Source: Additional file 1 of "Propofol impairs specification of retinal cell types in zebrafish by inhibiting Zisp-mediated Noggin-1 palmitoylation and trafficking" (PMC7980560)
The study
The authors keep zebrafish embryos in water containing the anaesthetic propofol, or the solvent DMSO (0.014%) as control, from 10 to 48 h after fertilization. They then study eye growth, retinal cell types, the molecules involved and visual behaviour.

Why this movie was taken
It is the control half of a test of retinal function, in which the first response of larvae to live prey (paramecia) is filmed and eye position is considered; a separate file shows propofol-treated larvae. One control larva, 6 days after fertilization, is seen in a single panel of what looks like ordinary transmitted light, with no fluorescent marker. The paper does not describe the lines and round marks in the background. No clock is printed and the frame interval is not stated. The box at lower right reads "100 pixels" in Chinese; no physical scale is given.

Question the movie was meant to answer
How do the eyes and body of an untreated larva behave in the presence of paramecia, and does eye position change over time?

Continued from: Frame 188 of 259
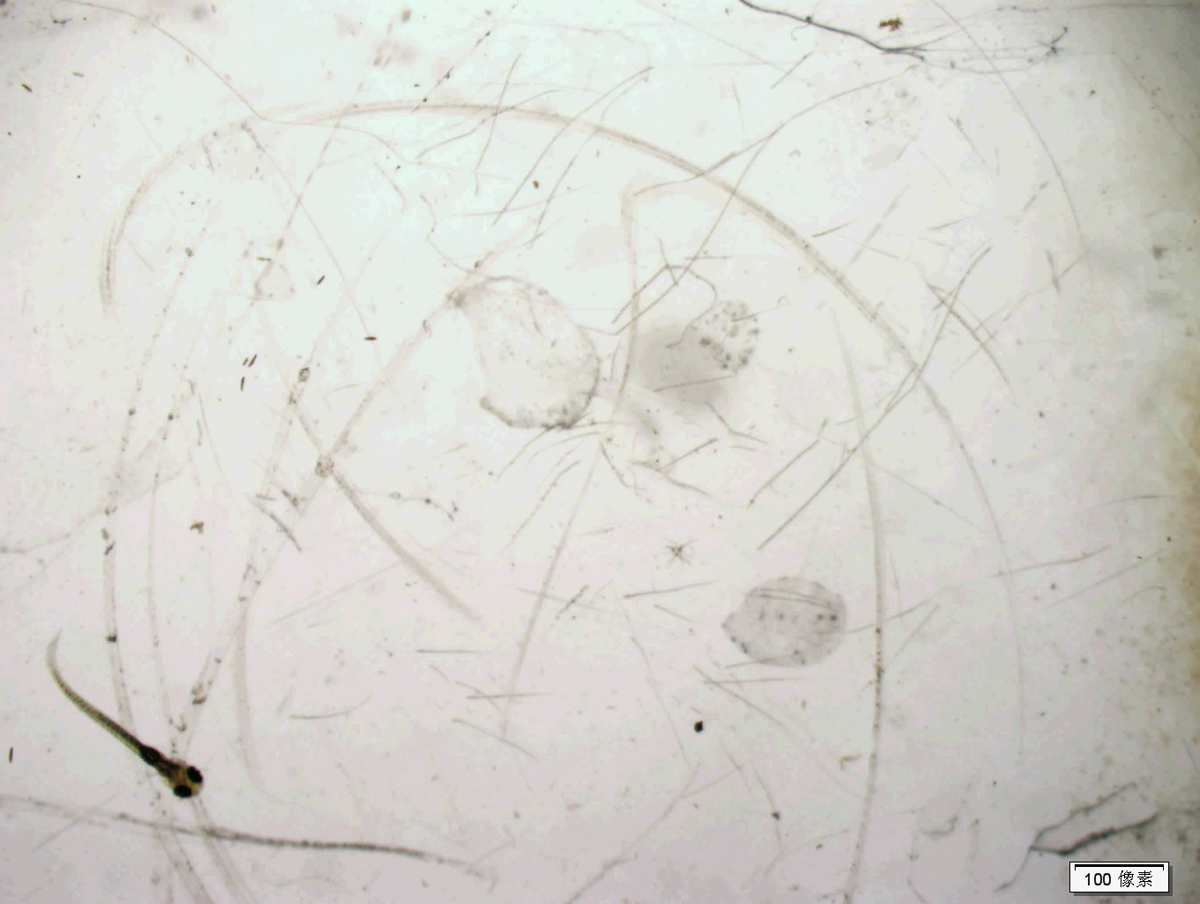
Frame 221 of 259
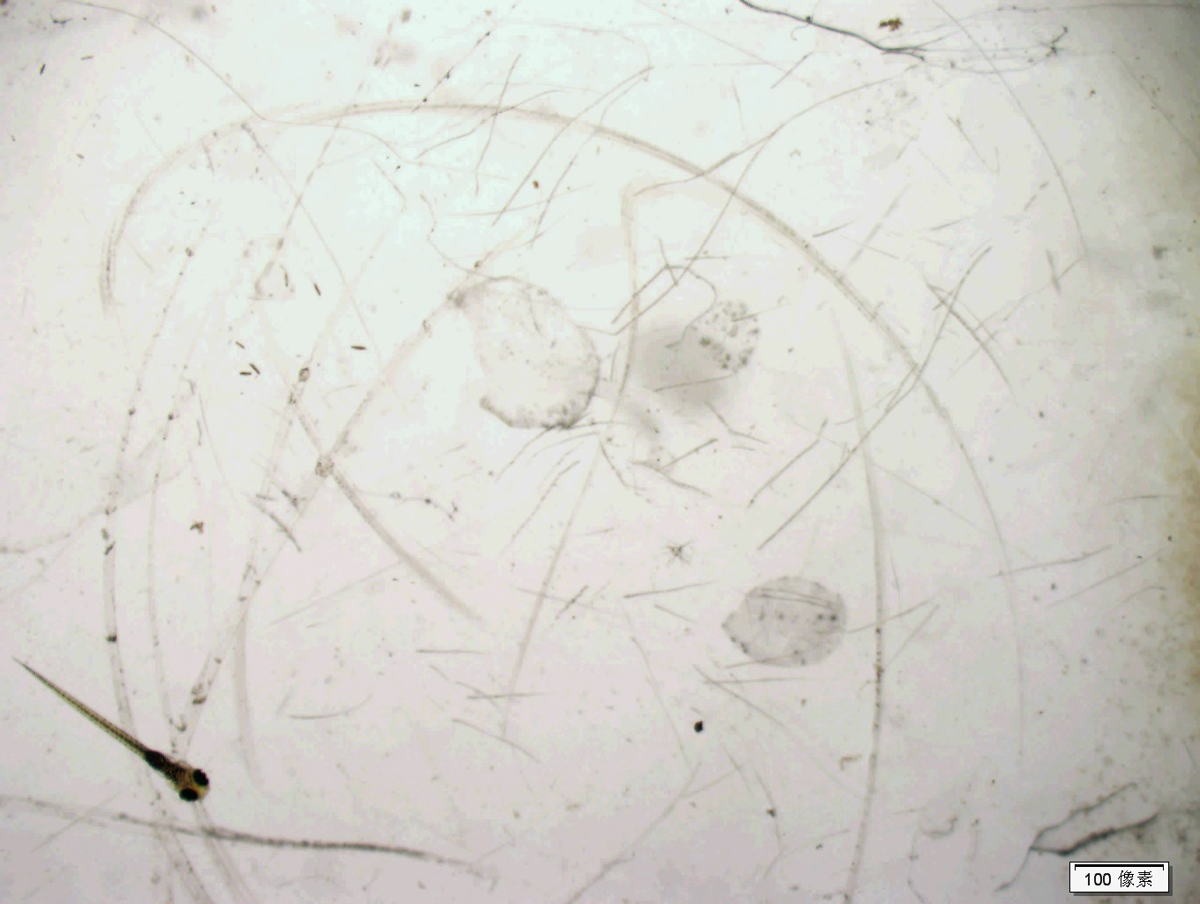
The larva ends its turning bout almost at once and goes back to rest. Its tail goes from the C-shaped curve to straight early in the interval, while the head advances only a few hundredths of a body length and keeps its heading. It then holds position with a straight tail, so its spinal swim circuits are again silent. The bend therefore mainly reoriented the body, although a brief counter-stroke could have been missed. In other work, an escape C-start is usually followed by a strong counter-bend and burst swimming. The lack of onward travel here favours a routine turn over escape.

The rod it turned from keeps moving and leaves the field while the larva is still, which supports a self-propelled paramecium; the larva does not follow it. The other clear rods keep reorienting nearly two body lengths away, probably too far to trigger a hunt. With no suitable prey evident nearby, this rest says little about vision. The eyes stay at about 30° throughout, so their return to the pre-hunt resting posture is lasting and not a momentary effect of the turn.

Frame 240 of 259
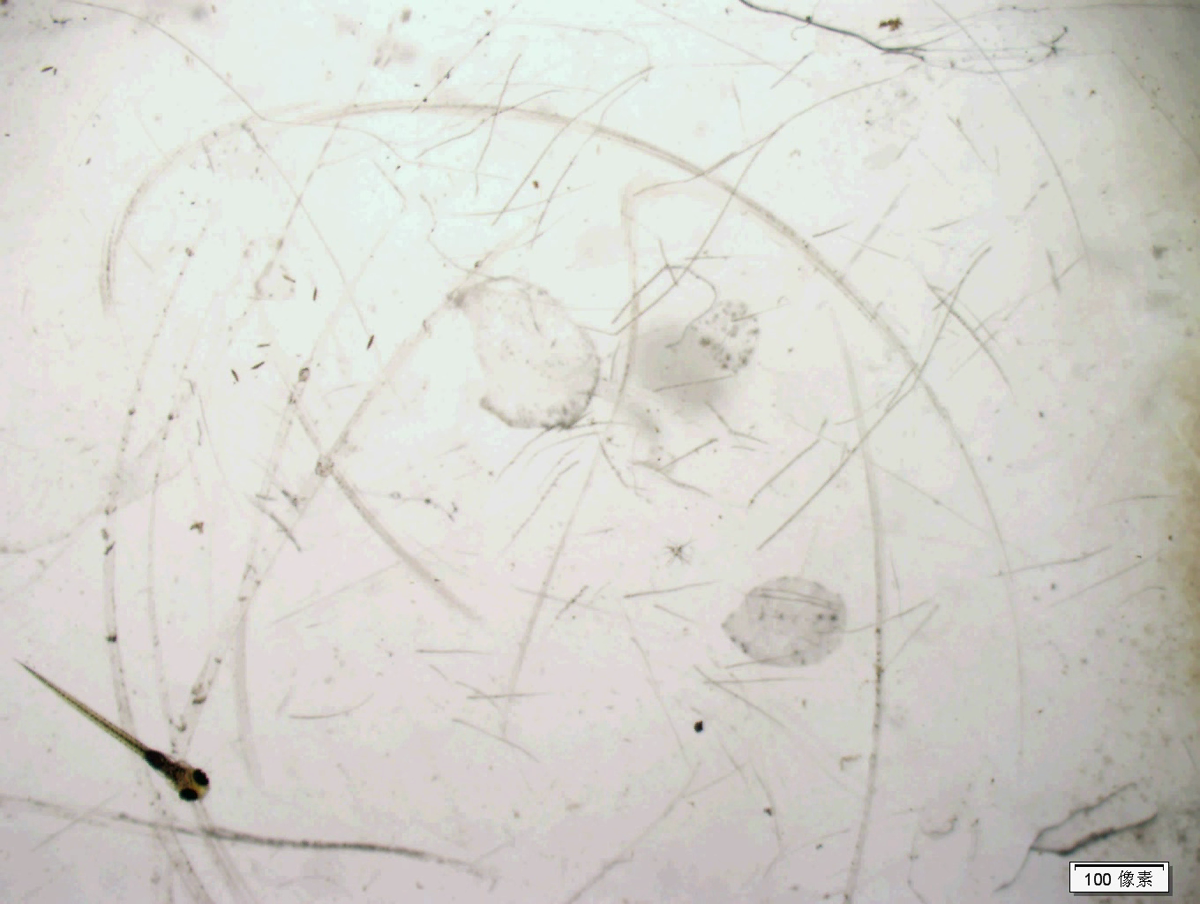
The larva remains at rest, so its spinal swim circuits stay silent through the whole interval. Head, trunk and straight tail keep their place and heading, with no swim bout, orienting turn or strike. The pause that followed the last turn is therefore a sustained one, although the time scale is unknown.

Its prey stays active: the three clustered rods and the lone rod beside them repeatedly change orientation in different directions but travel little, which fits ciliary pivoting by living paramecia. They lie nearly two body lengths away, to the side of and slightly behind the head. In other work, larvae mostly hunt nearer targets, so these probably give the retina and tectum too weak a stimulus to release a hunt. Low hunting drive would look the same, so this rest neither supports nor weakens the earlier evidence for visually guided hunting.

The eyes stay unconverged at about 30°, matching the absence of nearby prey and of any pursuit.

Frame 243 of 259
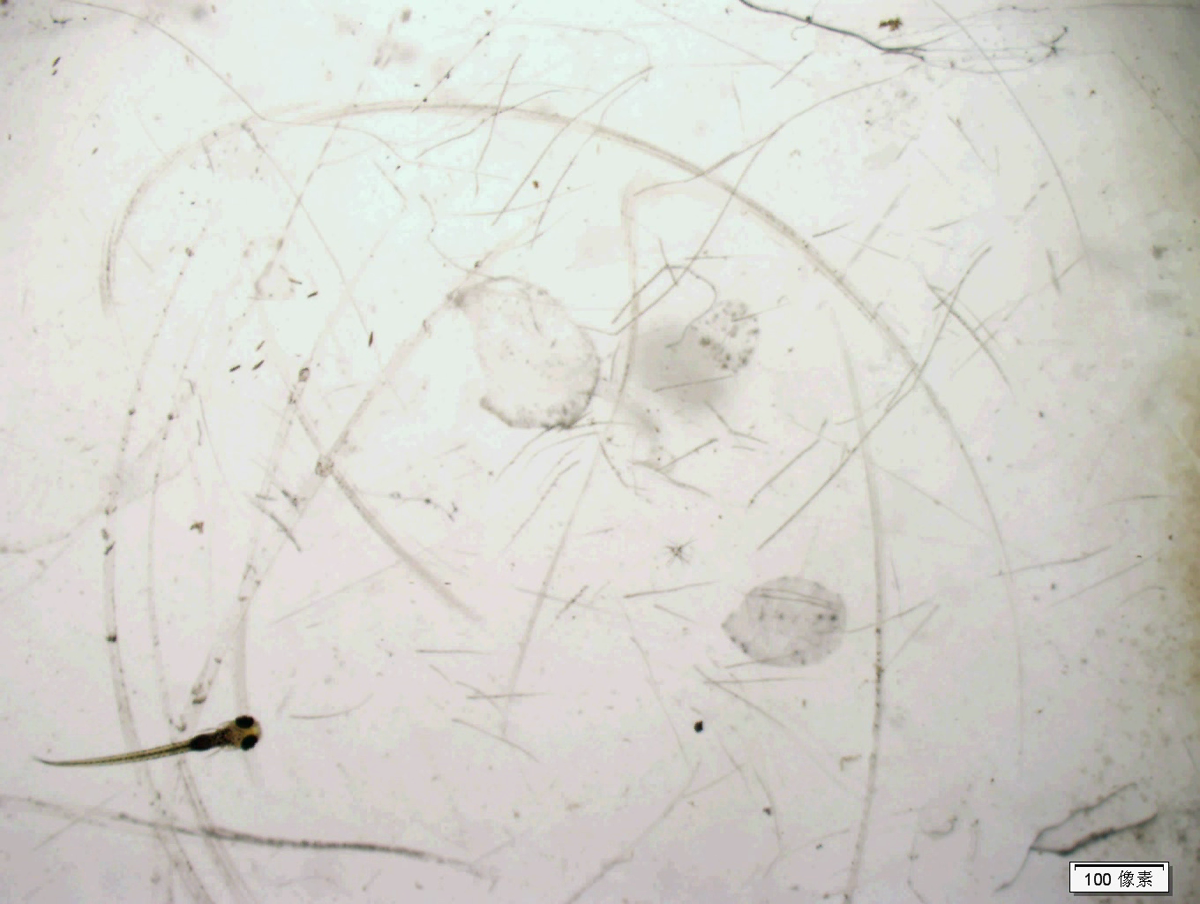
The larva breaks its long rest with another turning bout. Its head swings roughly 45° and shifts about a fifth of a body length between consecutive frames. The body then forms an S, its front trunk curved toward the side it turns to and its rear tail curved the other way. The tail nearly straightens, with only the tip hooked toward the turn side, as the head advances just over a tenth of a body length more. This fits strong initial motor-neuron drive on the turn side, then alternating contraction travelling toward the tail, although the first bend was too fast to be seen.

The turn is toward the side of the paramecium cluster, but leaves it well off the larva's line and over one and a half body lengths away. No clear prey lies along the new heading, and the summed eye angle stays near 30°, with no convergence like that at the earlier hunt's first turn. A spontaneous routine turn is therefore clearly likelier than hunting, and it shows the preceding rest was not loss of motor ability.

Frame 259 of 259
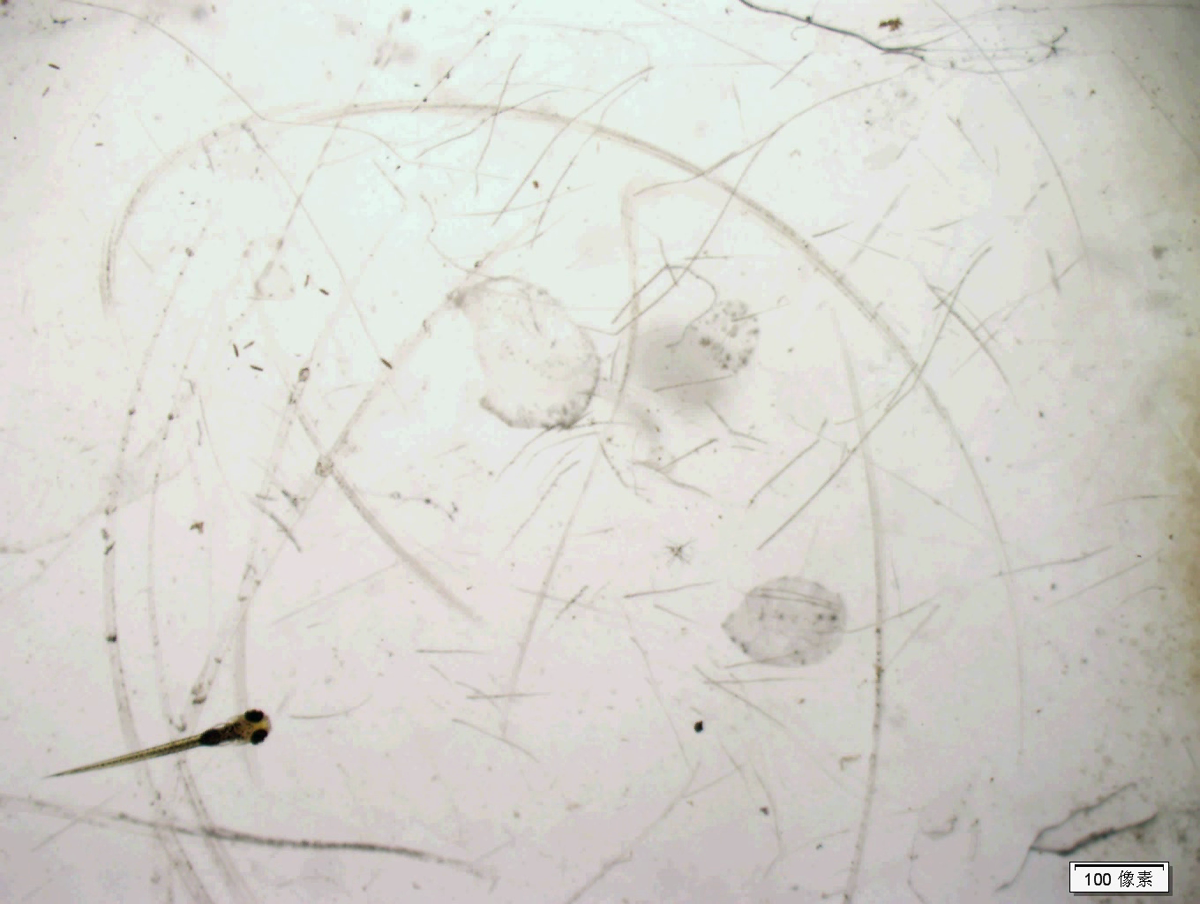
The larva finishes its turning bout and returns to rest. The tail-tip hook straightens early as the body glides about one-twentieth of a body length, with the head's heading almost unchanged. Head, trunk and tail then hold still to the end, so the swim circuits have fallen silent and the last bout was a turn with little travel, which fits a routine turn.

The distant rods, by contrast, keep reorienting independently, and the lone one also shifts about an eighth of a body length, as living paramecia would. They remain over one and a half body lengths from the head and well off its line, and the larva does not turn toward them.

The eyes end at about 30°, as before the hunt. Across the movie, this control larva's best evidence for functional prey vision is the single stepwise approach, in which its eyes converged from about 30° to over 70° in time with turns toward one paramecium. The strike that followed probably missed.

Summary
A hunting zebrafish larva uses its retina to detect small moving prey. In other work, the tectum and pretectum then recruit hindbrain and spinal circuits that converge the eyes and drive short swim bouts. Here the control larva rests with a straight tail until about frame 93, while nearby paramecia pivot and shift independently. At frames 34–36 it moves both eyes toward the side of the nearest one and holds that gaze without converging. As it turns 15–20° toward that paramecium (frames 94–97), the summed inward angle of its eyes jumps from about 34° to 60°. It steers closer with a J-like tail hook as the angle reaches about 70° (by frame 112), then 75° as the snout meets the prey (frame 121). It lunges by frame 123, but the strike probably misses: when the trunk moves off at frame 130, a paramecium lies almost where the target was last seen, and no nearby one is missing.

The larva then runs past a paramecium cluster and cruises in separate bouts, with S-shaped bends and turns not clearly aimed at prey (frames 130–167), while its eyes diverge in steps. It rests for most of frames 168–259, broken by two abrupt turns (about frames 188 and 241–243) that are more likely routine than hunting. Real times are unknown because no frame interval is given.

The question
The movie answers this well for one larva. The body rests, approaches a paramecium in steps and strikes, probably without success (frames 94–123), then cruises and rests, leaving other paramecia unpursued (frames 130–259). Convergence together with turns toward the prey is strong evidence of visually guided hunting, although touch could contribute at the final contact.

Eye position clearly changes over time. The summed angle is about 35° at first and about 30° during the sideways gaze, 57–60° from frame 95, 66–75° from frames 108 to 142, about 53° by frame 145, about 47° from frame 154 to 187, and about 30° from frame 188 to the end. One larva without its treated counterpart cannot show an effect of propofol.

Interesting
1. Convergence outlasts pursuit. The eyes stay near 70° while the larva swims away from the missed paramecium and the cluster (frames 130–142), then diverge in steps, two of them with turning bouts (frames 143–145 and 188). The hunting state may persist after a failed strike and be switched off by degrees. Confidence is high for the eye angles, low for the cause. High-speed eye tracking, comparing hits and misses, with imaging of pretectal and tectal activity, would test it.

2. Tail form may differ with behavioural state. The approach included a J-like hook (frames 106–112), whereas later turns used S- or C-shaped bends without clear prey (frames 145, 188, 243). A similar hook at frame 129, with the eyes converged, led past prey, so hooks alone do not prove hunting. Confidence is moderate to low. Tail tracking with spinal calcium imaging, using virtual prey, could test whether different motor programmes are recruited.

3. The larva does not renew its hunt after the probable miss, even with a paramecium about half a body length away (frames 168–187). That cell lay to the side and slightly behind; low hunting drive or poor target visibility could also explain it. Confidence is high that it did not pursue, low about why. Repeating the test with many larvae of known feeding state, and scoring prey position at each chance to hunt, would help separate these.

